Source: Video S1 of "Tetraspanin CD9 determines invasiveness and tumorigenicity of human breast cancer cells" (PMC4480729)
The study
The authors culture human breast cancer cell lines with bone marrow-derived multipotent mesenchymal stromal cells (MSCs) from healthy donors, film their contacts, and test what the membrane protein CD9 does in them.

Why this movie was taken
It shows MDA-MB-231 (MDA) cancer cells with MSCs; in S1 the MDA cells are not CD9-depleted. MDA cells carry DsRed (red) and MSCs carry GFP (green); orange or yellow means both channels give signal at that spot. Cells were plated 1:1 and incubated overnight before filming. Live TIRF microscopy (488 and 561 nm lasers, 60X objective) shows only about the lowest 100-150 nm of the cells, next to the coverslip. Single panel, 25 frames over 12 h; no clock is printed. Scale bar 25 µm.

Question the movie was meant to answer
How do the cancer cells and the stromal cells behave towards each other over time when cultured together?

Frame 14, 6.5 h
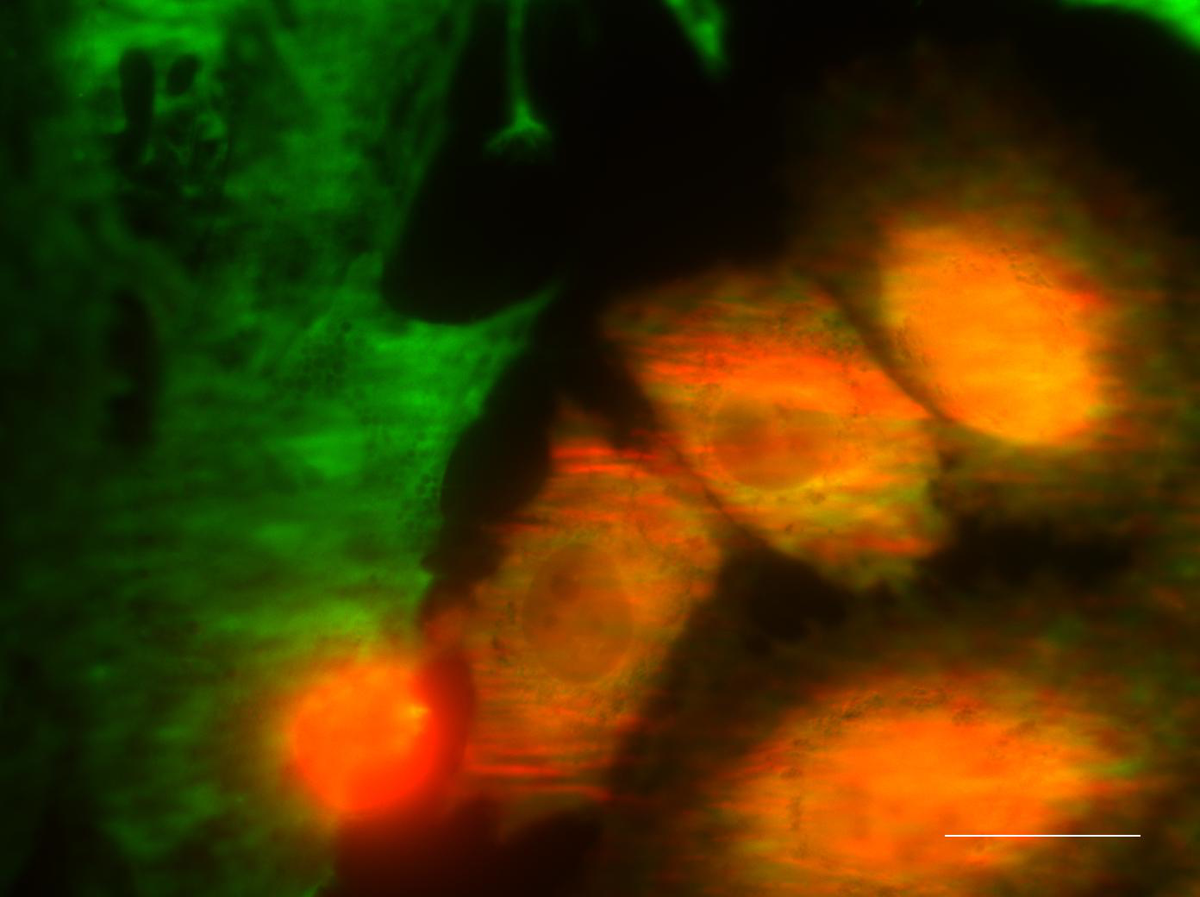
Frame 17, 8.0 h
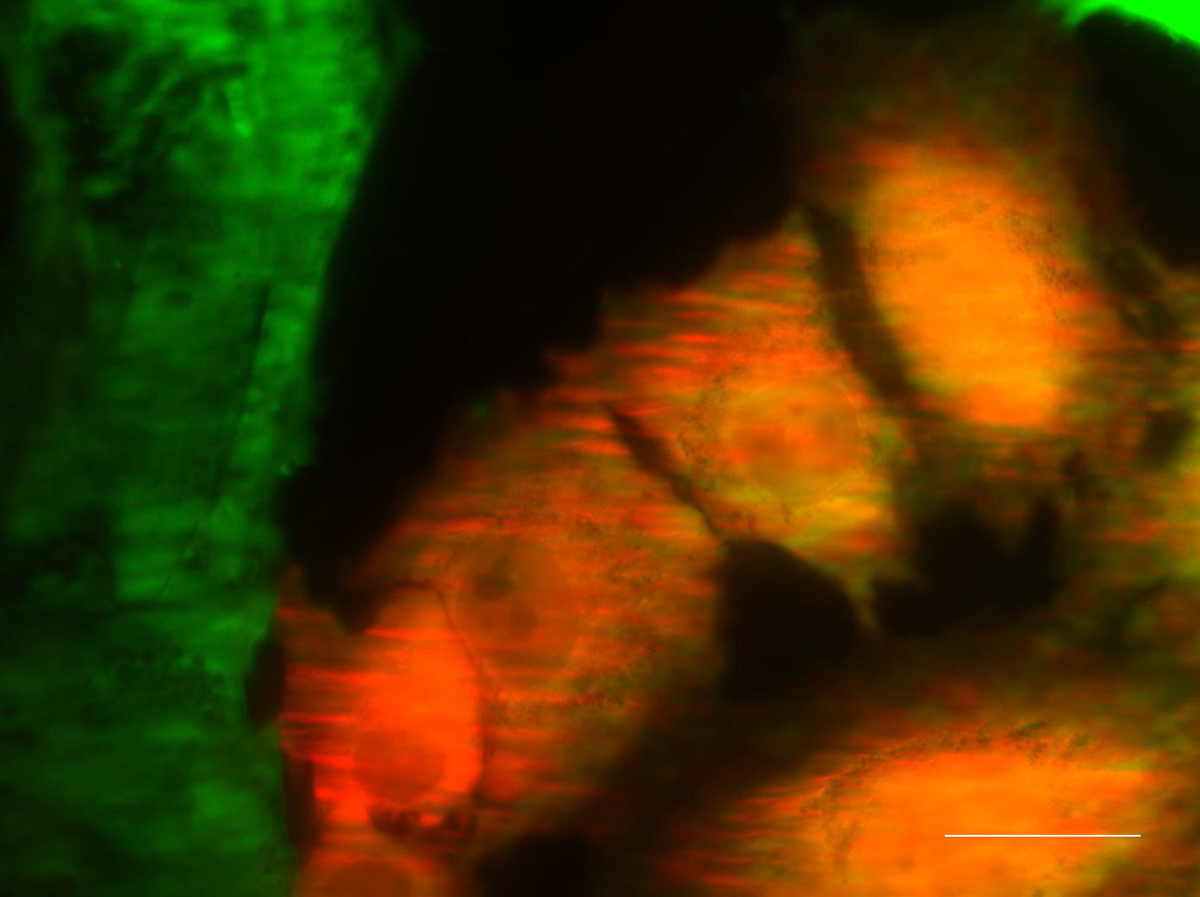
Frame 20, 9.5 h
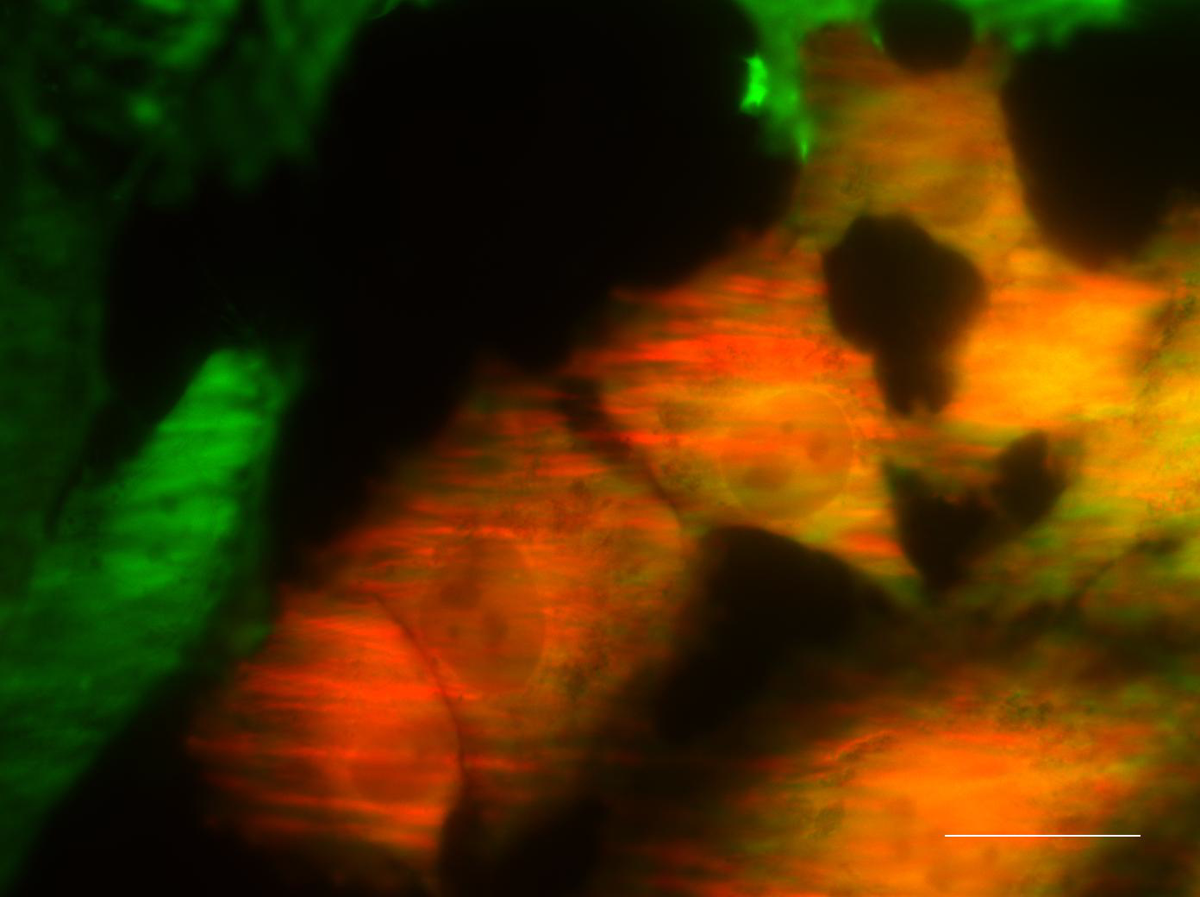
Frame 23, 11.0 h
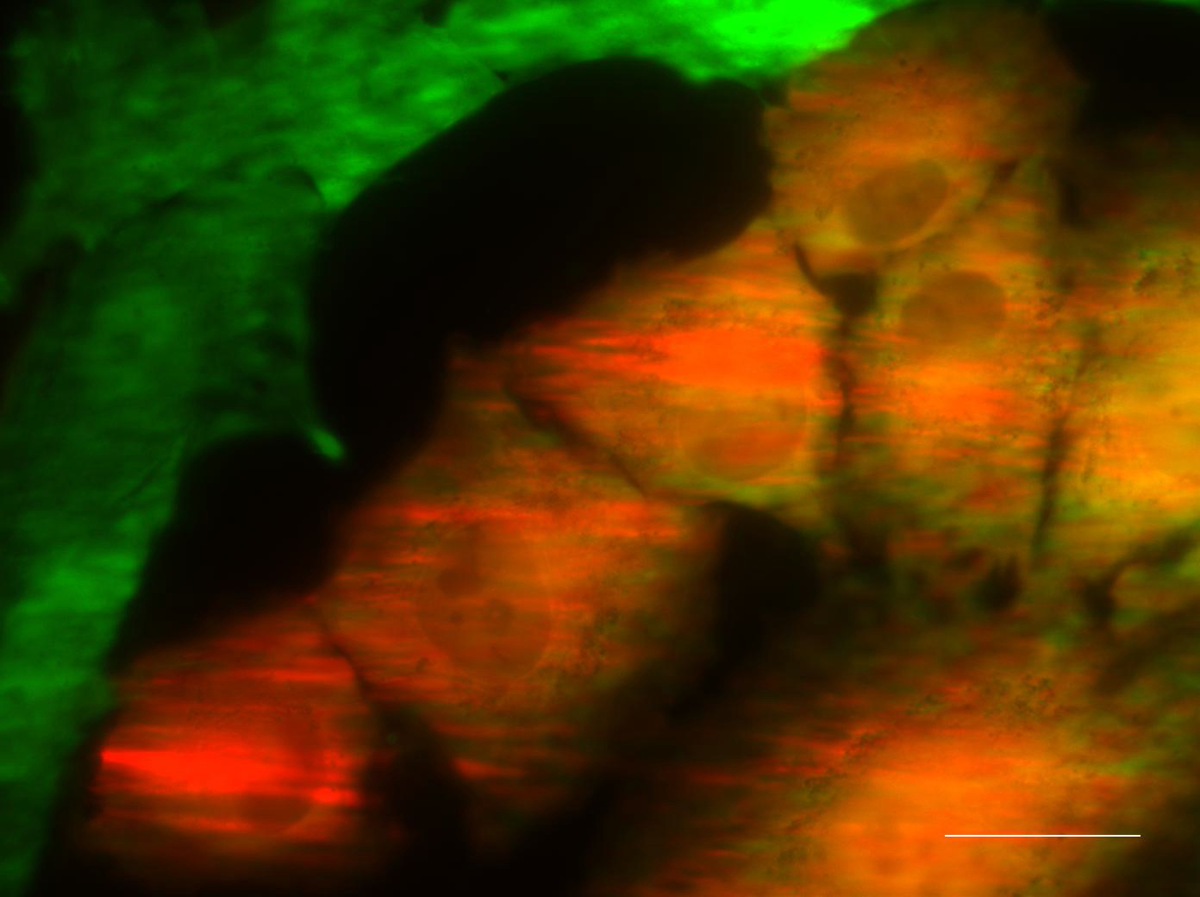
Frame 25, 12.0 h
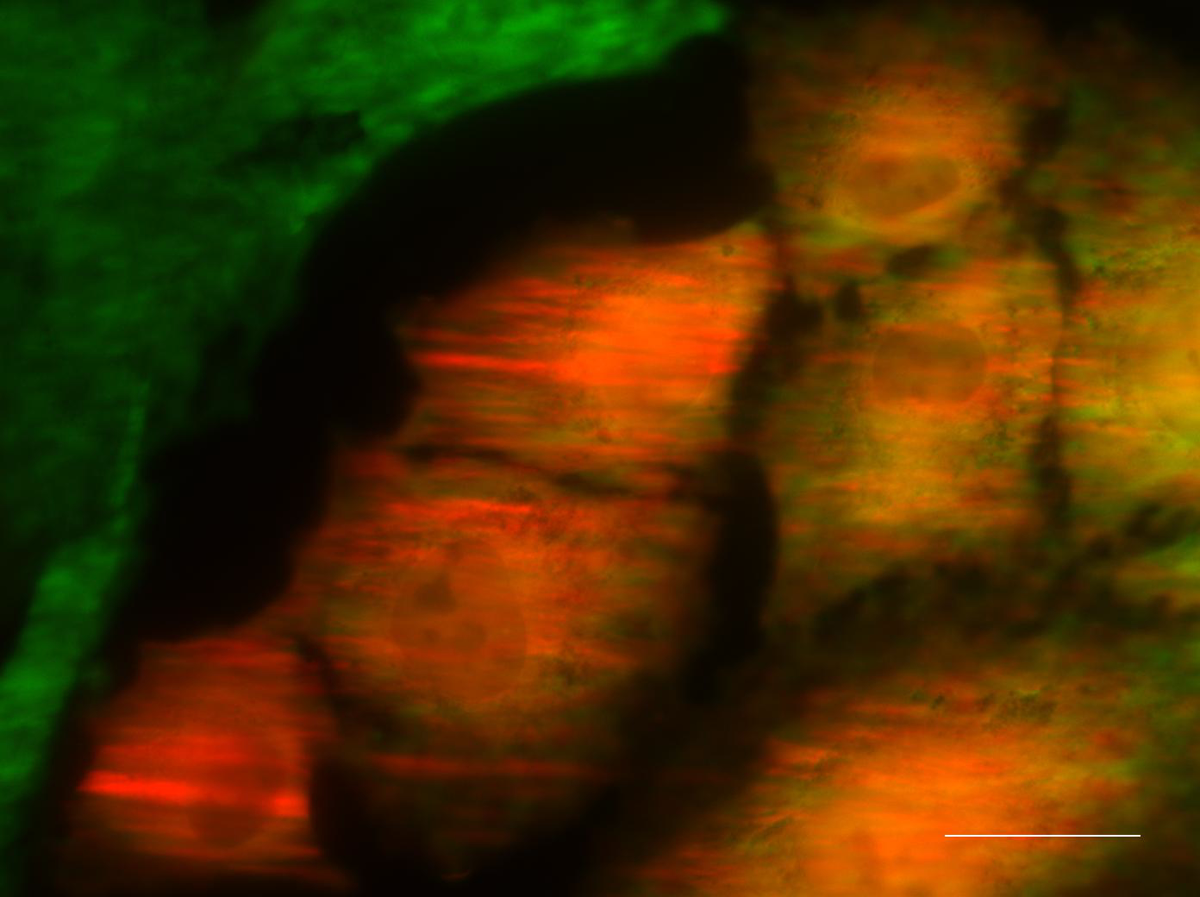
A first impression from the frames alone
A mobile GFP-dominant body sits on a cancer-cell margin, away from any visible MSC. Seen: when the upper cancer cell rounds at 8.5 h and its skirt leaves this gap, a round GFP-dominant spot about 3 µm wide appears on the neighbour's margin. At 9.0 h it lies roughly 5 µm farther along the edge, toward the dividing cell. It is doubtful at 9.5 h, visible again beside the thin cancer-cell bridge at 10.0 h, and gone at 10.5 h. The earlier notes missed it. No visible MSC margin reaches this place during the film. Spectral overlap from DsRed should look like the cancer cells themselves, and this spot does not. Inference: it may be an MSC-derived vesicle, migrasome or fragment carried by cancer cells and exposed or released when one rounded. Its loss could mean uptake, detachment or a move out of the evanescent field. Fluorescent debris is the main alternative, and it was not present before filming as far as can be seen.

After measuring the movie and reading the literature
Green stromal-type speck clings to cancer cell edge
One green speck about 2.5 micrometres wide, probably but not provably a piece shed by a stromal cell, shows at cancer-cell edges in three frames while a neighbour divides; similar specks occur in the companion film and in one of the paper's still images.

What cannot be tested comes first. There is no cancer-only film, stromal membrane marker or z-stack, and frames are 30 min apart. Where the speck came from, whether a cell carried it and where it went are therefore inferences.

What is seen: when the upper cancer cell rounds to divide, a small green body shows at its neighbour's edge. It is present in 3 of 25 frames (8.5, 9.0, 10.0 h), about 2.6-3.0 µm wide, with a green excess of 47-67 grey levels and, on the best-fitting background, no red excess. A one-sided background gave some red in the first frame, where the spot straddles the cell. In two frames it beats all 546 competing green maxima on cancer cells; in the third it does not, but stands out over dark glass. If it is one body, it moved 5.3 and then 4.3 µm. It cannot be fitted at 9.5 h and is not visible at 10.5 h.

The film is Fig. 2C, so Video S2, with CD9-depleted cancer cells.

Shed stromal material is the likeliest source, about 70%. In this film a withdrawing MSC leaves red-free green bodies about 2 µm wide on the glass at 2.5 h, so such material was present before. In S1 similar, brighter bodies sit on cancer-cell edges. Fig. S2A also shows a few greenish dots on an MDA control cell beside a GFP-labelled MSC, not remarked on. Against this, no shedding was caught, the speck is broader and dimmer than the glass bodies, and the MSC came no nearer than 22 µm. The cell that divides had, though, touched the MSC sheet hours earlier. Other green debris or a cancer-cell granule is not excluded.

A detector that finds the speck in all three frames gives 8 hits on cancer areas here, but 5 are streaky edges or MSC borders, and 18 in S1, not all checked. I therefore claim repetition in one film by eye and profile, but no difference in frequency and no CD9 effect.

The paper reports rare uptake of large MSC pieces by MDA cells (Fig. 8D,E). A later paper shows MSC migrasomes taken up by leukemic cells (PMC9926842). What remains new is one small unmarked body near a division. "Migrasome", "carried" and "taken up" are all unproven.

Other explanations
(1) Green-fluorescent debris not from MSCs (serum, dead cell, autofluorescence): predicts the same pixels; not excluded without cancer-only culture; about 18%. (2) A green-rich granule or protrusion of a cancer cell: cancer cells here have a green component and greener streaks, and most other detector hits are such edges or MSC borders; against it, a round body with no red excess, over dark glass in frame 21; about 10%. (3) DsRed overlap, noise or compression: against it, no red excess with the best-fitting background and amplitudes above all 546 competitors in two frames; about 2%. Separate question: two or more bodies rather than one moving, about 25%; compatible with any origin.

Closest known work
Nearest: PMC4480729 (source, opened): MSC material taken up by MDA cells; same cell types, but large pieces and other labels; Fig. S2A dots unremarked. PMC9926842 (opened, passages): bone-marrow MSCs make migrasomes (class up to 3 µm), and migrating KG-1a leukemic cells take them up; effect on metastatic cancer cells left open. Differs: other recipient cell; here no marker or retraction fibre. PMC4533790 (opened, passages): transfer between MSCs and cancer cells, mainly cancer to MSC, plus microvesicles with MCF7. PMC9023195, PMC5815277: search abstracts only. What is left as new: one small green body at the edge of CD9-depleted cells around a division, with origin unproven.

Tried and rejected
DsRed overlap: rejected. Noise or texture: rejected for frames 18-19, not by amplitude alone for frame 21. Back-tracking before 8.5 h: failed. First whole-field detector: mostly MSC texture, missed the target in frames 18-19, not used. Second detector: finds the target in 3 of 3 frames, but 5 of its 8 hits here are not free bodies, so no S1/S2 comparison is claimed. CD9 dependence: not testable with one film per condition. Migrasome identity, uptake and cancer-only control: cannot be run. Literature: six searches.

